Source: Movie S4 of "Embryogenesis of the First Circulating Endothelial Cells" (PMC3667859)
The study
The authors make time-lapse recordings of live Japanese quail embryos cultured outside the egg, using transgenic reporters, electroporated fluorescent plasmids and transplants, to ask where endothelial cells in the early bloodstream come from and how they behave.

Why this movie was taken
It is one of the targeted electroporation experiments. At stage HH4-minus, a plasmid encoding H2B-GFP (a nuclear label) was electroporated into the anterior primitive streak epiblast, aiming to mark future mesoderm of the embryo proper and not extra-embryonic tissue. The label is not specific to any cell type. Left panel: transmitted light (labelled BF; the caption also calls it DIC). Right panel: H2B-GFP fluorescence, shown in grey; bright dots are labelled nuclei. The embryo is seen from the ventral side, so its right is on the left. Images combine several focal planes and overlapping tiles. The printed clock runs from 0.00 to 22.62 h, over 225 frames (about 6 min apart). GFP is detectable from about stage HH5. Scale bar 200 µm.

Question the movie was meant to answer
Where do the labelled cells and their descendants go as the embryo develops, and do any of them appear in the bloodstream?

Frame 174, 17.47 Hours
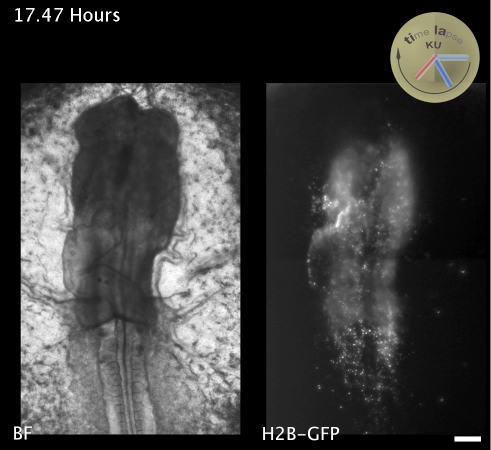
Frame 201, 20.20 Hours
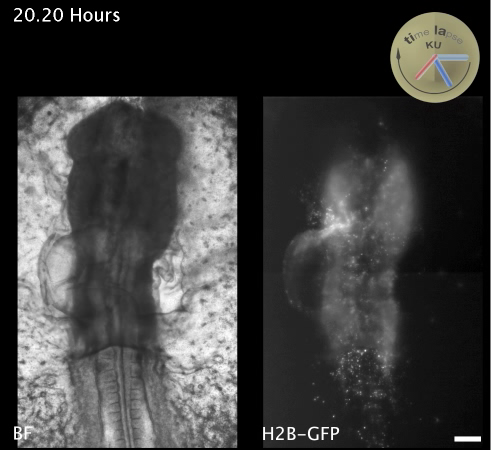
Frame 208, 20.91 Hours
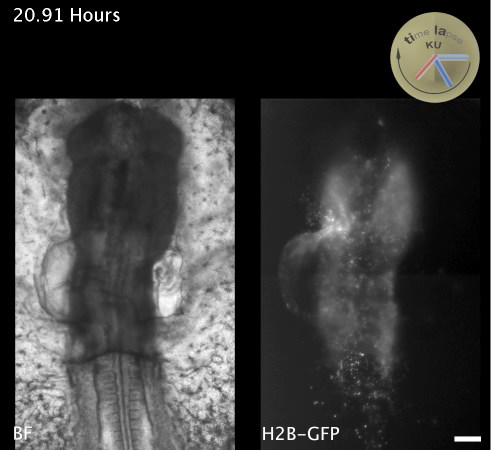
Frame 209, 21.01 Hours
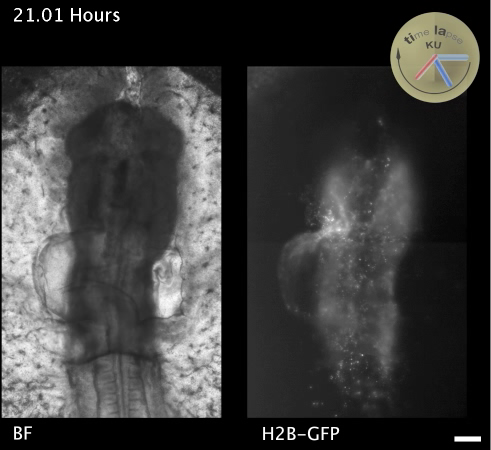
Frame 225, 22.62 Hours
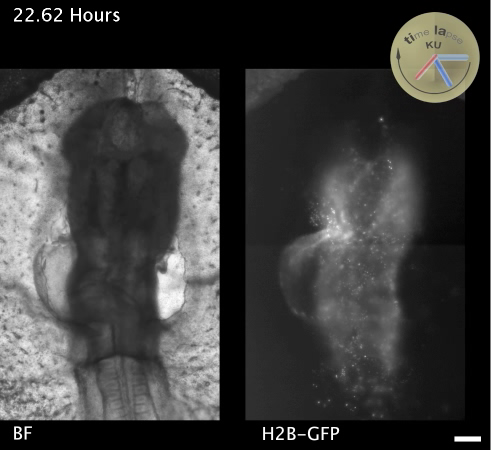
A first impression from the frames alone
The pair of labelled streaks does not fit one cell in steady flow; slow or to-and-fro transport, two cells, or loose cells outside the embryo fit better. Seen (from the notes; these two frames are not on the sheets): two short drawn-out H2B-GFP signals about 200 µm apart, six minutes apart, absent at 21.31 and 21.61 h. The second lies just outside the head margin. Established: a cell in continuous flow crosses this distance in far less than six minutes and would normally be gone by the next frame. Inference: if it is one cell, it moved slowly overall, oscillated in a weak early plexus, stuck and released, or recirculated. If not, these are two cells, implying more traffic than sampling shows, or shed cells stirred in the medium by the beating heart. The position outside the margin also raises whether the vessel is embryonic or extra-embryonic. This sharpens the study question: how many labelled cells circulate, and through which channel.

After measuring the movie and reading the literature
Two brief streaks beside a quail embryo's head
Two brief labelled streaks beside the head, six minutes apart, look like nuclei caught moving fast along one channel; whether they are two cells or one cell coming round again cannot be told, but one slowly moving cell is unlikely.

What could not be tested comes first. The original focal planes and fast imaging are not available, so neither the identity of the cells nor their true speed can be settled from this movie.

Late in the recording, after the heart has begun to move blood, two short bright lines appear beside the quail embryo's head, one in each of two frames six minutes apart. The authors circled both. They are real, far above noise and about 200 um apart, and lie at or just outside the dark edge of the head.

The first reader argued that the pair does not fit one cell in steady flow, and favoured slow or to-and-fro transport, two cells, or loose cells. This is partly right. A flowing cell does not need six minutes for 200 um. But blood runs in a circuit, so one fast cell may pass twice. If the lines are blur within an exposure of about 100 ms, the speed was roughly 0.2-1 mm/s, far above the 0.55 um/s of one slowly drifting cell.

That speed is an inference, and a control weakened it. Labelled nuclei in crowded tissue can look as long as the streaks at a matched threshold, and both lines have two humps. The fast reading therefore rests mainly on each line lasting one frame, on one arc fitting both, and on Movie S5. There, five focal planes of one time point catch a labelled object at successive places beside the head, then turning in towards the heart inlet; two of those single-plane streaks also show two humps. A heart-bound vein would fit, but no wall is resolved in Movie S4.

The detector found only these 2 events in 77 frames, although it recovered all 75 full-strength injected streaks; it was weaker for faint ones. Two unrelated passes would fall in adjacent frames by chance about 2.6% of the time. This could mean one returning cell or a burst of shedding. It could also mean selection: just these two frames share a raised background and may have been projected or scaled differently. The cause is untested, and Movie S5 shows no such step. The count therefore says little about how many labelled cells circulate.

The paper already reports these two circles as fast free circulation, and says such cells are few and reach extra-embryonic vessels. Figures 4, 5, 6 and S1 do not show the streaks. The main part of the finding is already explained; one cell or two remains open.

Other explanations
1) One cell in slow, to-and-fro or stop-start transport, 10%. For: rolling, saltatory and trapped cells are described in the paper, the net distance is small, and shape alone does not prove blur. Against: no resting or rounded cell is seen at either site in frames 212-215, and the S5 sequence shows fast travel in a like position.
2) Loose cells outside the embryo, stirred by the heartbeat or medium, 10%. For: the streaks lie just outside the dark head and no vessel wall is resolved in S4. Against: one arc fits both axes, though with only two streaks this is weak; the S5 path curves in towards the heart.
3) Artefact: debris, compression or one time point drawn twice, 5%. For: both frames share a changed background. Against: far above noise, different place and angle, ordinary frame-to-frame change.
4) Selection by rendering, affecting the count and not the streaks; no separate probability. The lift in only these two frames among 210-223 suggests another projection or scaling, so streaks in ordinary frames may be lost by 'algorithm-selected Z planes'. Cause untested; a lighting change is possible. In S5 no such brightness step was seen at the streak time point, which does not support a general rule.

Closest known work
Nearest: PMC3667859 (opened; source paper). Same two streaks, read as free circulation at high speed. What is left: whether the pair is one cell or two (unresolved here too), and the background lift in just these frames. PMC3195083 (opened, passages only): quail-chick chimeras place the origin of circulating endothelial cells in extra-embryonic tissue; same origin question, later stages, no matching streak data in the passages read. PMC2939056 (search abstract only): transgenic quail time-lapse of vessel formation. PMC10586597 (search abstract only): flow of about 41 um/s in three-day chick vessels after the heart was stopped; not comparable with a beating heart. My four searches gave no paper on identifying single cells across sparse frames.

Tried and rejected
One time point split into two frames: rejected. A partner streak within the same frame: none. More uncircled streaks: none, with a detector tested by injection; a first version gave mostly tissue motion. Colour search for circles failed because the rings are white. A vessel wall in S4 brightfield: not resolved. S5 22.6 and 22.7 h as one time point with streaks removed: rejected, texture correlation 0.345, like other neighbours. A firm speed of 0.7-1 mm/s, in my first draft: dropped after the control on labelled nuclei, now about 0.2-1 mm/s and inferred. Speed from S5 plane spacing: about 190-670 um per step against streaks of 38-76 um, so the plane interval was probably longer than the stated 100 ms, or only part of the path was captured; not used.

